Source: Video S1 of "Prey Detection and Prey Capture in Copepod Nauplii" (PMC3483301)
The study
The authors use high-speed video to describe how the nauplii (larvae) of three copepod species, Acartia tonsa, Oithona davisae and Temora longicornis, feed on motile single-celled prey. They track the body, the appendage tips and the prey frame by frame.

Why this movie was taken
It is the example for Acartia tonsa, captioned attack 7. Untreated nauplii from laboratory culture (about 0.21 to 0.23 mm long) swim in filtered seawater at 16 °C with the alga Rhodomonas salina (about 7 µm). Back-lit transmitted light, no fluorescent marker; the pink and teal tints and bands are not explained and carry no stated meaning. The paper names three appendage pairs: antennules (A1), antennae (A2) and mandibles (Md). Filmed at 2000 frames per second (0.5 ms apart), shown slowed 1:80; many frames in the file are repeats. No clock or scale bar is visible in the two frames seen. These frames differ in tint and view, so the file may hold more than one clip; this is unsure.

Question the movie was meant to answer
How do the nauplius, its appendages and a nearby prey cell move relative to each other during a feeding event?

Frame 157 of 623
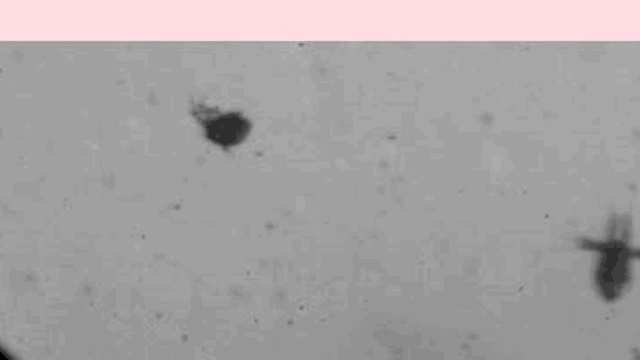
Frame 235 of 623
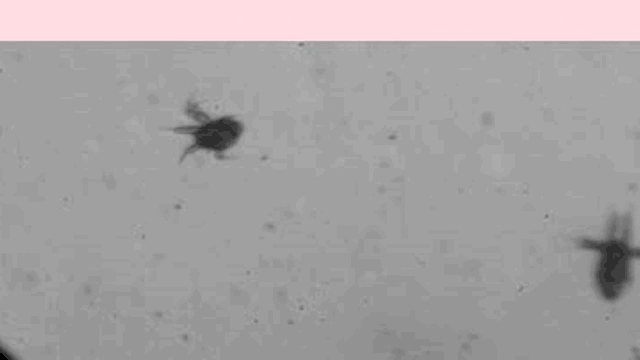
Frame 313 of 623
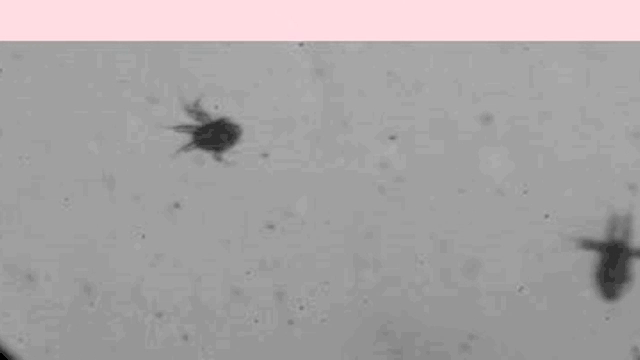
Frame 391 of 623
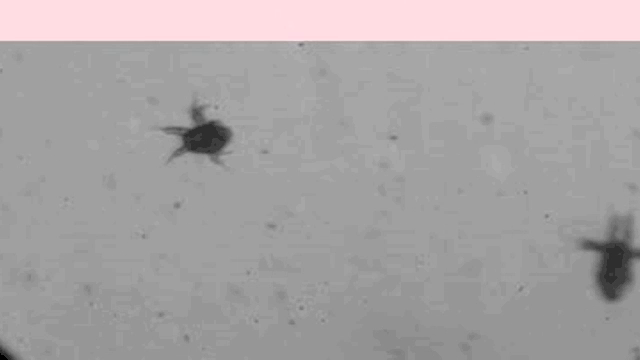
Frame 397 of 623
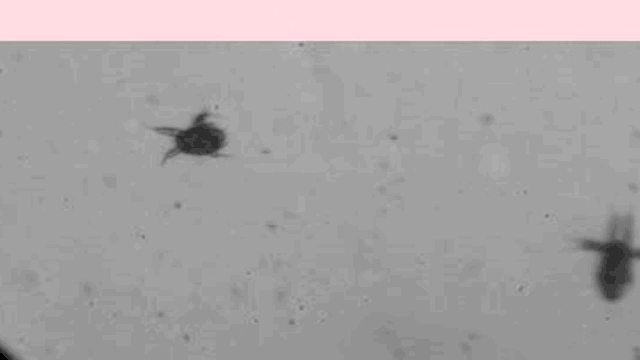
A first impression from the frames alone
In both attacks the body turns away from the side where the cell lies before the cell is drawn in. In the frames, the first nauplius swings about a quarter turn away from the cell's side. The second tilts further away from its cell as the cell ends behind and to one side, and the notch that is probably the ventral mouth region then faces the cell. The inference is that the turn is a positioning step that puts the mouth and the feeding current's intake toward prey that has already been passed. The background does not describe such a reorientation. With two events the shared direction could be chance, and the first animal's mouth cannot be seen.

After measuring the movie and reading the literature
Nauplius tilts, but not to aim its mouth
Two filmed copepod larvae do tilt their heads away from the side where their prey lies, but in the one attack where the mouth side can be seen the tilt is small and does not point the mouth at the cell, and in the other about half of the swing comes after the prey is lost from view.

The tests that matter most cannot be run here: many attacks, hits against misses, two camera angles. One test I did run went against my own method. The first body-angle fit in clip 2 under-read known rotations, so it was replaced by an outline fit that recovers them with a slope near one.

Both larvae (2 of 2 Acartia attacks) tilt the head away from the flank beside which the prey passes. Whether this aims the mouth can be asked in only one, clip 2, where the ventral notch is visible. There the calibrated tilt is about 11 degrees over frames 433-463, and 21-22 degrees from frame 411 or 429 to the last sighting of the cell at 477, with reversals on individual strokes. Meanwhile the cell shifts about 90 degrees in screen bearing as the body goes by. The cell sits 46 degrees off the ventral axis at 433 and about 53 at 463. That difference is within error: it shows no approach. Once the cell is behind the ventral axis, more head-left tilt can only take the ventral side further off it.

Some measurements favour a helpful turn. Before frame 435 the cell is ahead of the ventral axis, where the same tilt would bring it nearer. The offset falls to 41 degrees by 477. In clip 1 rotation supplies about 26 of the 78 degrees by which the first cell's bearing changes over frames 77-93. The turn may therefore help during passing.

Clip 1 swings about 100 degrees, partly out of plane. The prey that began ahead is last seen at frame 115, with about 44 degrees done and 50-60 to come; capture then is inferred, and it may only be hidden. A second cell, right and behind, is never taken through frame 397.

Elsewhere, 0 of 2 Oithona attacks turn away; both turn around or toward the prey. Temora backs and tips out of plane, with a slight unmeasured shift that might be a lean away.

All eight source figures were opened. The paper already reports passing the cell, positioning by the jump and pulling from behind. The nearest paper opened, on relocation jumps, states that A. tonsa reorients during jumps by slightly asymmetric strokes. What is left is a shared direction in two events, which chance gives half the time. Seen: tilts and cell paths. Untested: cause, stroke asymmetry, flow and benefit. The claim is limited to these two attacks.

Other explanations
1. Active turn that aims mouth and intake at a cell already passed (first reader). About 8%. For: the jump is said to position the nauplius; clip 1 rotation contributes about a third of P1's early bearing change. Against: in clip 2 the offset shows no net fall over the claimed window and turning head-left is the wrong sign for a cell behind the ventral axis. The needed test (many attacks, hits versus misses, two cameras) cannot be run here.

2. Turn is a by-product of unequal or ventrally directed strokes. About 55%, as mechanism inside the best explanation. For: tilt reverses with strokes; slight stroke asymmetry is the published way A. tonsa reorients. Against: no forces or left-right stroke differences measured.

3. Roll and projection exaggerate the clip 1 turn. About 80% likely to contribute. For: axis shortens about 20%. Against as sole cause: antennules end pointing left instead of up.

4. Chance agreement in direction. With 2 events a shared direction has probability one half; not excluded.

5. P1 in clip 1 was hidden, not captured, at 115. Not excluded; then the before/after split of clip 1 has no meaning.

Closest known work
Nearest: PMC3480368 (opened at passages on turning). Same species and filming; "In A. tonsa reorientation takes place during the jump and is accomplished by slightly asymmetric strokes", and animals may rotate about the long axis. Differs: relocation jumps without prey.

PMC3483301 (opened, source): same attacks; bypass, positioning and pull from behind. Differs: no Acartia turn angle.

PMC8268059 (search result only): nauplius swimming model with rotation.

Left as new: only the turn's direction relative to prey side, in 2 attacks, which is too few to call a finding.

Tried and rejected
Area-template tilt under-recovered imposed rotations, so tilt is now taken from the outline fit; a check's bearings and body centres are kept with that caution. Automatic prey tracking lost the cell from 435 and was replaced by reading by eye. Segmentation angles alone move with folded limbs. The tail is cut at 399-407, so no start angle is given there. Milliseconds were not assigned because frame timing and Fig 4 numbers could not be reconciled. Withdrawn from my first version: that the clip 2 offset measurably rises, that Temora shows no reorientation at all, and that most of clip 1's swing is after capture (about half, and capture is inferred).

